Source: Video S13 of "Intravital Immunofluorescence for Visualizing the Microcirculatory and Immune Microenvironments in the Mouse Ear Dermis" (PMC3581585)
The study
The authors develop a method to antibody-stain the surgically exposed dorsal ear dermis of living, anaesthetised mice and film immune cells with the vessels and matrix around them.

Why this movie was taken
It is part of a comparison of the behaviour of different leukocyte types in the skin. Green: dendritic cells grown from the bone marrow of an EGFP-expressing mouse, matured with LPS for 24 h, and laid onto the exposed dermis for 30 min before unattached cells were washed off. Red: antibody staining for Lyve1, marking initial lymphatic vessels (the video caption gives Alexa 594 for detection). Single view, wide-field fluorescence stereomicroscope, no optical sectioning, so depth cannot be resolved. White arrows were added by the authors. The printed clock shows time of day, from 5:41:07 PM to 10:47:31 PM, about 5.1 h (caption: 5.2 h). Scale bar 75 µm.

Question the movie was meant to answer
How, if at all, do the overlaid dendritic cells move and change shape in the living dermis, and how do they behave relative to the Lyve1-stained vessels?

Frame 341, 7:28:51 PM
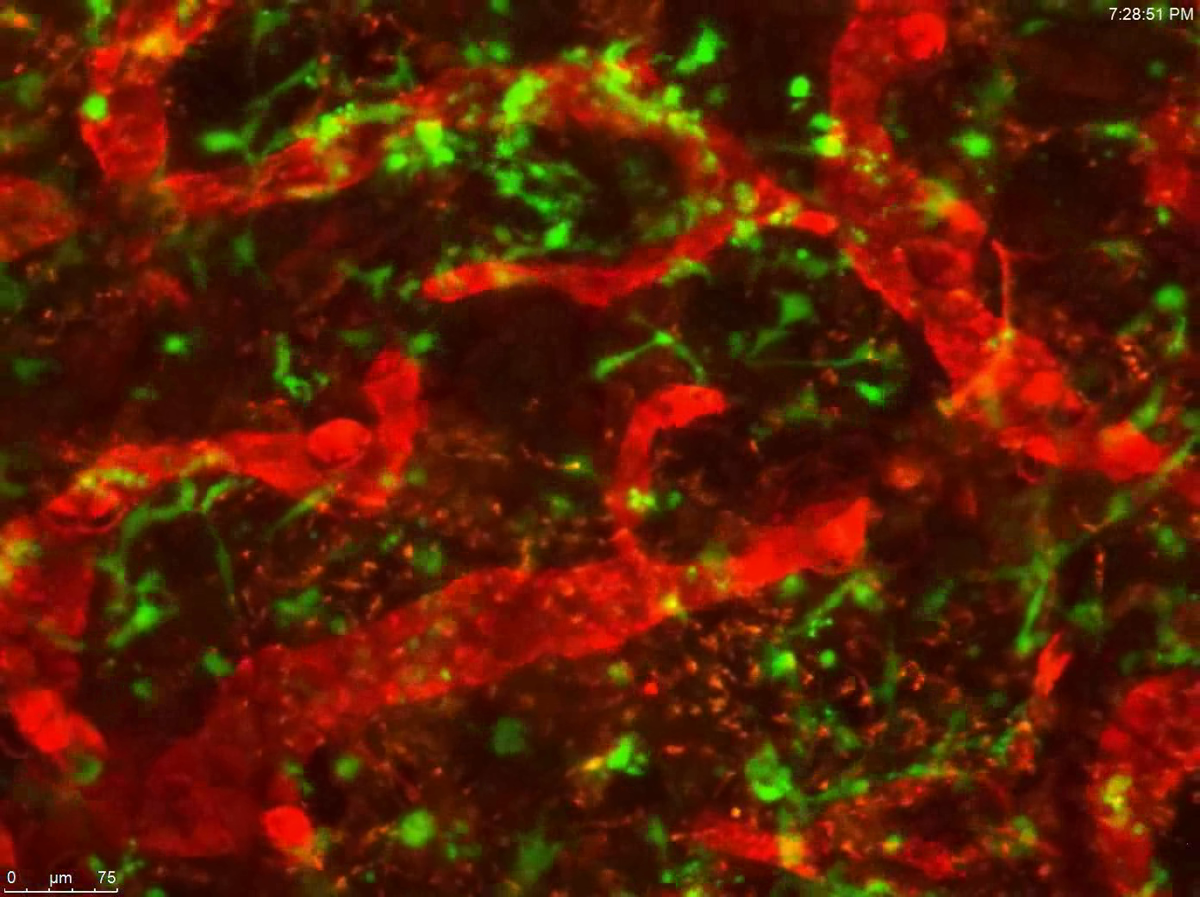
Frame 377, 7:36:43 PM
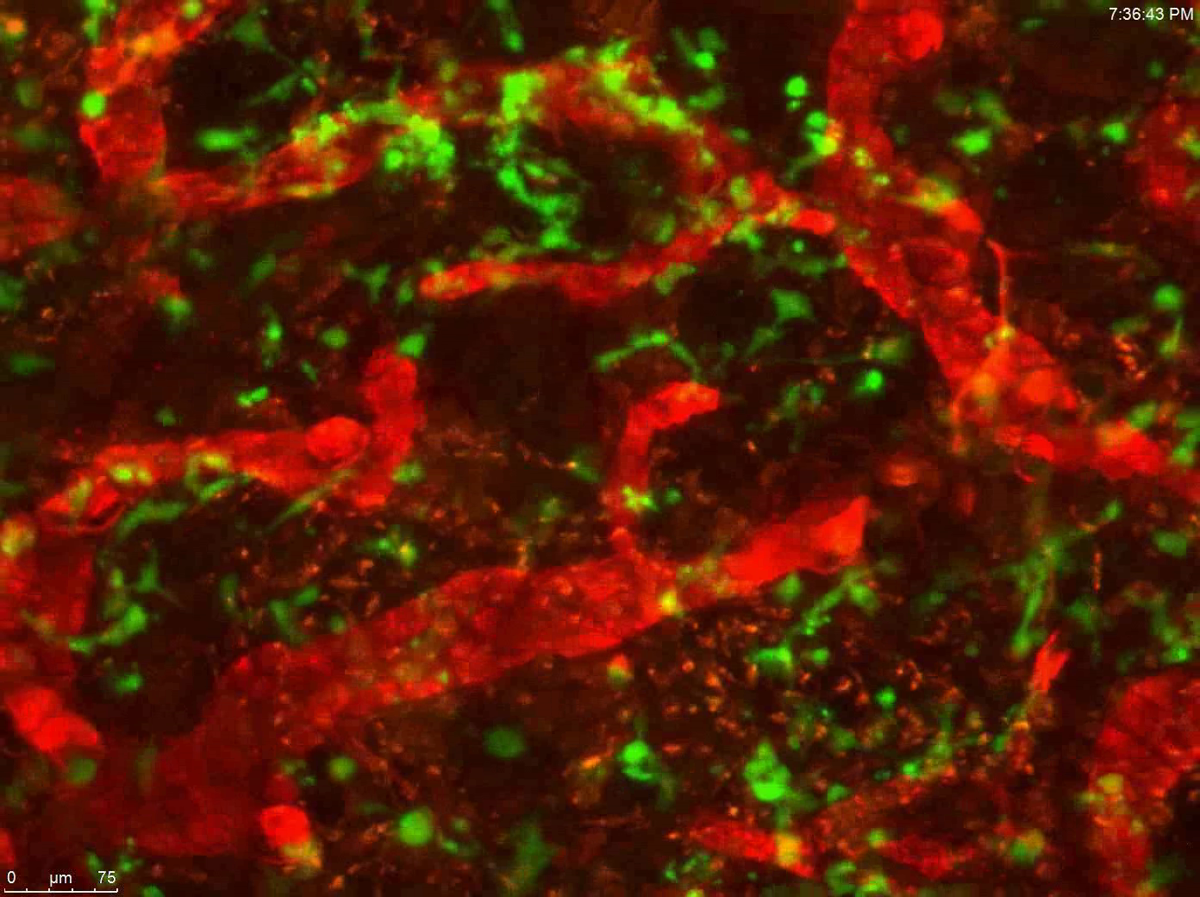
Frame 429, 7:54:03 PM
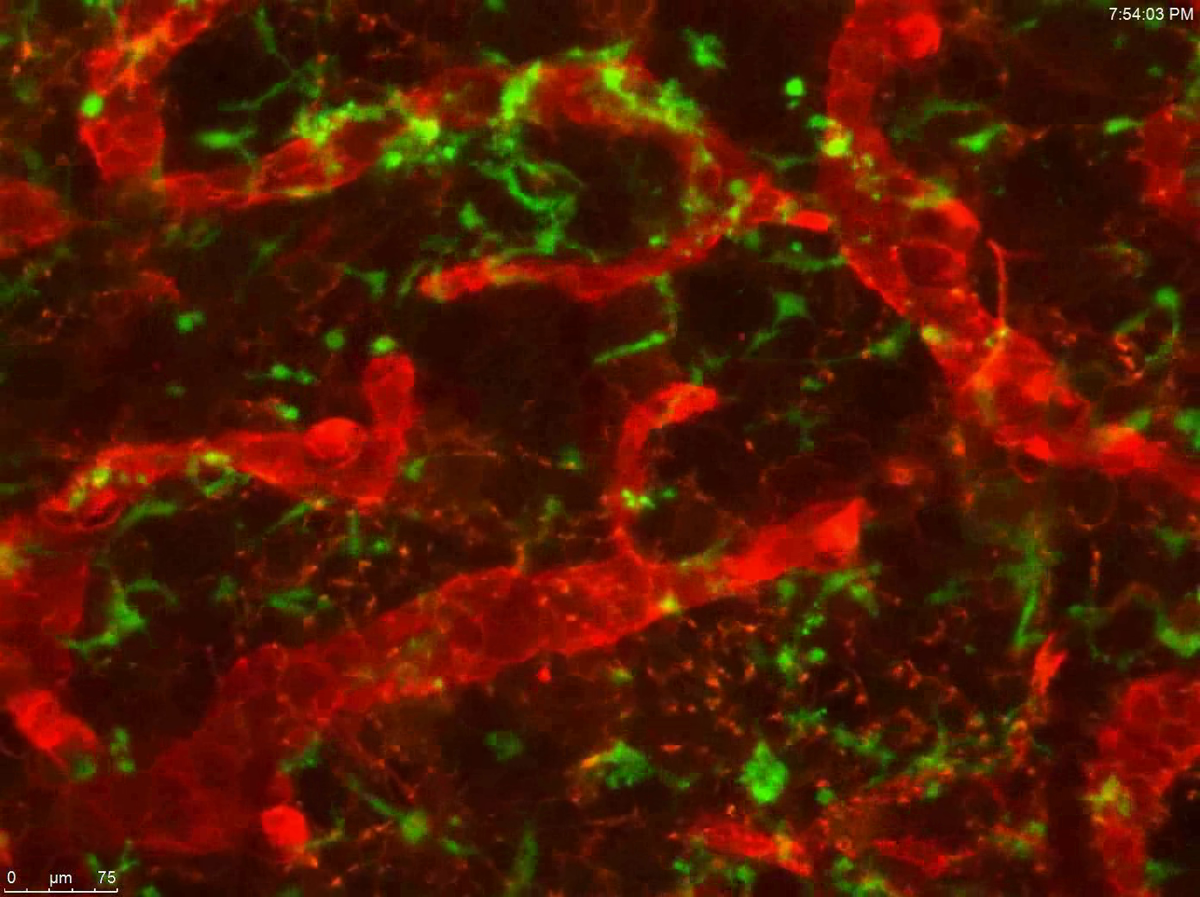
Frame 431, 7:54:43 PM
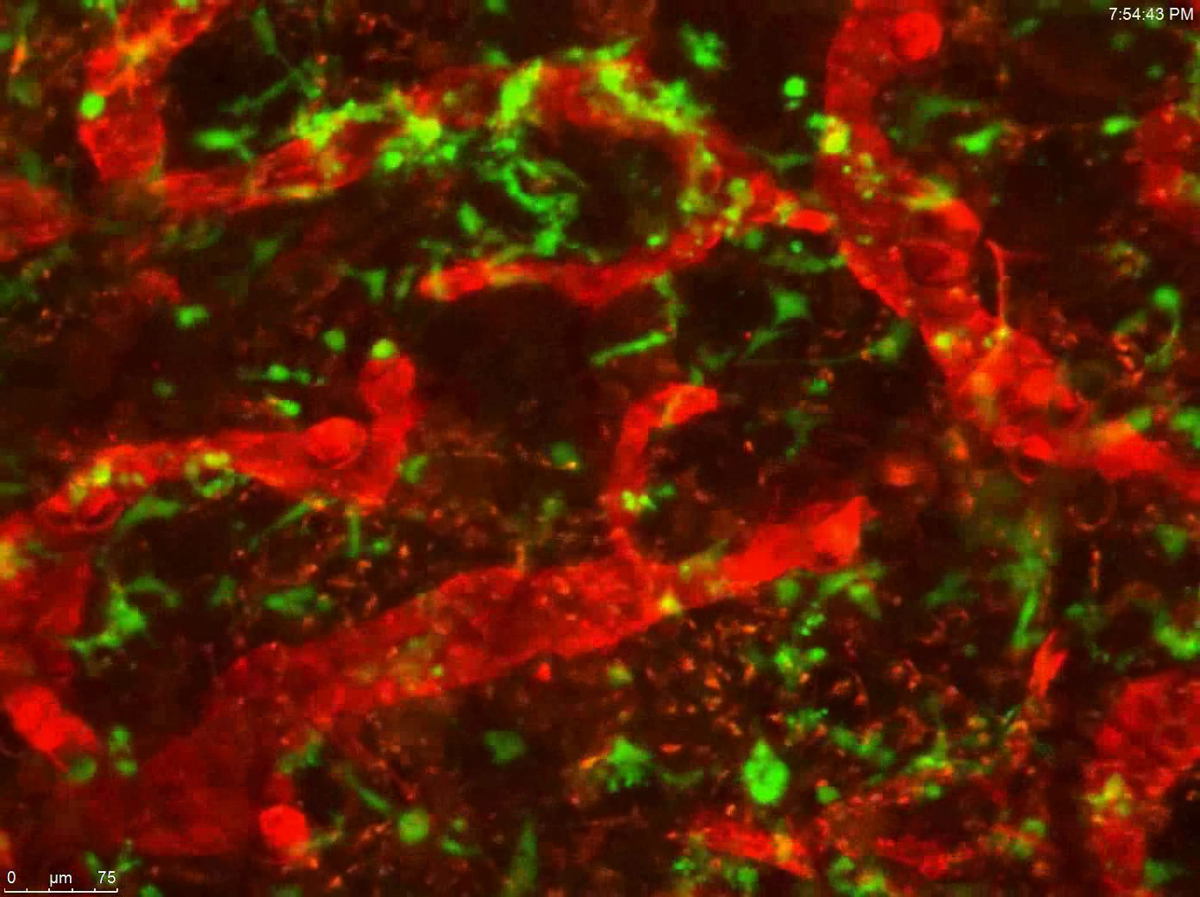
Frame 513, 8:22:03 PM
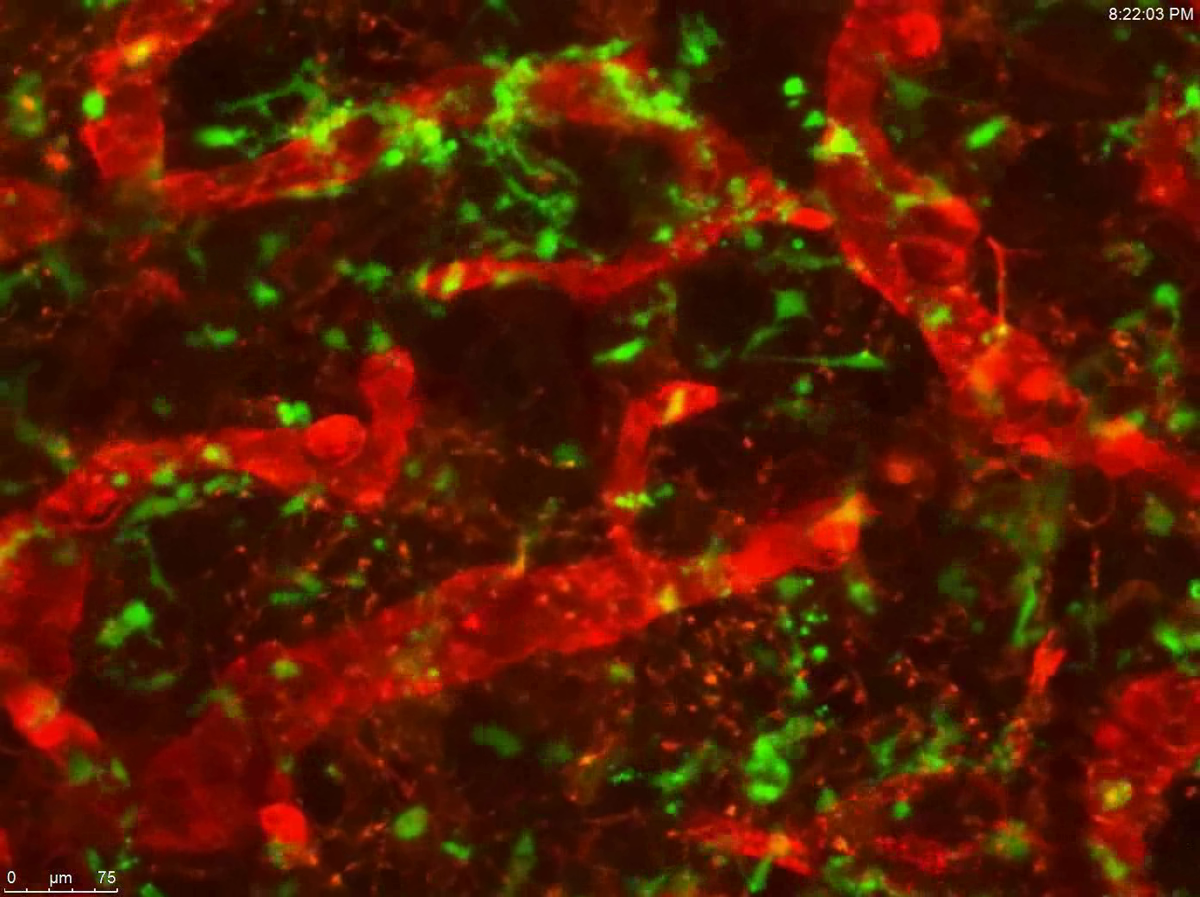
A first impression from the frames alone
The arm of the crossed figure that 'withdraws' may be a second dendritic cell that steps onto the curved capillary's blind tip. Seen: around 7:36 PM the crossed figure still has an arm pointing from its node toward the capillary tip. By about 7:51 PM (frame 422) that arm is gone, a thin strand hangs between the narrow branch and the pocket, and EGFP first overlies the tip, with faint signal just outside the tip at 7:54 PM. The notes treat arm loss and tip signal as separate events. Inference: the crossed figure was at least two cells, and one reached the tip along the arm's own track. Established: blind-ended capillaries are entry sites for dendritic cells in skin. This would be the best source-to-tip route in the movie.

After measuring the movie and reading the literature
Dendritic cell parks on lymphatic tip, then leaves
What looked like one branched dendritic cell losing an arm was a separate piece, most likely a second cell, that moved onto the blind tip of a lymphatic capillary, stayed rounded there for about a quarter of an hour, and then came off the other side instead of travelling down the vessel.

The decisive test for where this cell sat, optical sectioning, cannot be run on this wide-field movie; lumen versus surface is therefore inferred. Mixed-colour cells and a nuclear marker, which would prove two cells, are also absent.

The first reader suspected that an arm of a crossed EGFP figure was really a second dendritic cell that moved onto the blind tip of a nearby Lyve1+ capillary. The pixels support this for the one event in question. Until 7:44 PM the arm runs from the bright node to the capillary, its end probing the tip. Between frames 401 and 403 it comes free at the node, and the gap widens while the arm stays bright. The freed body bends over the tip and shortens there. Over half an hour arm signal falls as tip signal rises (r = -0.96), which 0 of 271 other region pairs match. The spindle, which should have swollen had the arm retracted, gains 9 against the tip's 56.

Some measurements go against a tidy transfer. Frame-to-frame changes do not correlate (r = -0.01), and arm plus tip rises from 87.6 to 102.1; about 28% of the tip's gain is unexplained. The continuous path carries the claim. A shed fragment remains possible.

On the tip the cell was nearly still for 14.7 minutes (net 3.3 µm) and lay mostly within the Lyve1 outline whichever fixed mask was used (0.02-0.23 outside). This resembles what the authors treat as a sign of entry: stopping, squeezing, rounding. Yet it slid off the concave edge, stretched across the stem with its front end outside on the far side, and by 8:46 PM was off the vessel, dimmer. Two further visitors to the same capillary did likewise: one overlay the tip around frames 631-657 and withdrew upward; one straddled the stem from about frame 619 and lay beside it by about 830. So 3 of 3 mobile visitors that I followed came off sideways and none moved down the vessel. They were picked by eye on one vessel, so this is no rate. Contact outside the lumen is the simplest reading. The nearest paper opened reports that dendritic cells were never seen to exit skin lymphatic capillaries, which makes entry and exit less likely.

Figure 8a shows this field and tracks two other cells as entering, not this one; the text warns of false positives. What is left as new is small: one resolved visit in which overlap, arrest and rounding were not followed by travel along the vessel. It says nothing about the two entries that the authors marked.

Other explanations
1) Arm retracts into the spindle, ~2%: the gap travels away from the node; spindle gains 9, tip 56. 2) Tip signal mainly from another strand or the right-hand blob, ~3%; a small contribution near frame 419 is possible. 3) Fragment shed by the spindle cell, ~9%: it extends, rounds to 26 µm and migrates, but no nuclear marker. 4) Luminal entry and exit, ~12%: for, about 15 min arrest, rounding and 0.02-0.23 outside red; against, no axial travel, ends outside the stem, published DC exits absent. Red at the footprint is unchanged (0.987 vs 0.997), uninformative near saturation. 5) Entered, and a different cell emerged, ~5%: the body is continuous in checks. 6) Splice, focus or green bleed into the mask, ~1%: fixed masks give the same order; clump stable.

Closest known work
Nearest: PMC6440485 (opened), intravital ear skin: 5-10% of intralymphatic T cells exit capillaries in 45 min and DCs were never seen to exit; differs in endogenous inflamed DCs scored as intralymphatic. PMC3581585 (source, passages read): same movie, two other BMDCs claimed as entering. PMC8161367 (opened): DCs approach blind-ended capillaries and enter by flaps. PMC8008951 (opened): DC docking by CD44/hyaluronan/LYVE-1. PMC11294460: search abstract only. Left as new: one resolved BMDC that stops and rounds on a capillary tip and leaves without moving down it.

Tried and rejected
Lumen versus surface from the red channel: uninformative, near saturation. Dimming as proof of passing beneath: suggestive only; flux also fell (75 to 44) and the sharpness measure did not change. Arm-tip correlation as proof of transfer: fails at frame-to-frame scale. Automatic tracking past frame 593 jumped to a neighbour, so later fate is not claimed. Not run, and needed: optical sections, mixed-colour cells, a nuclear marker, and a blind count of visits across all vessels.

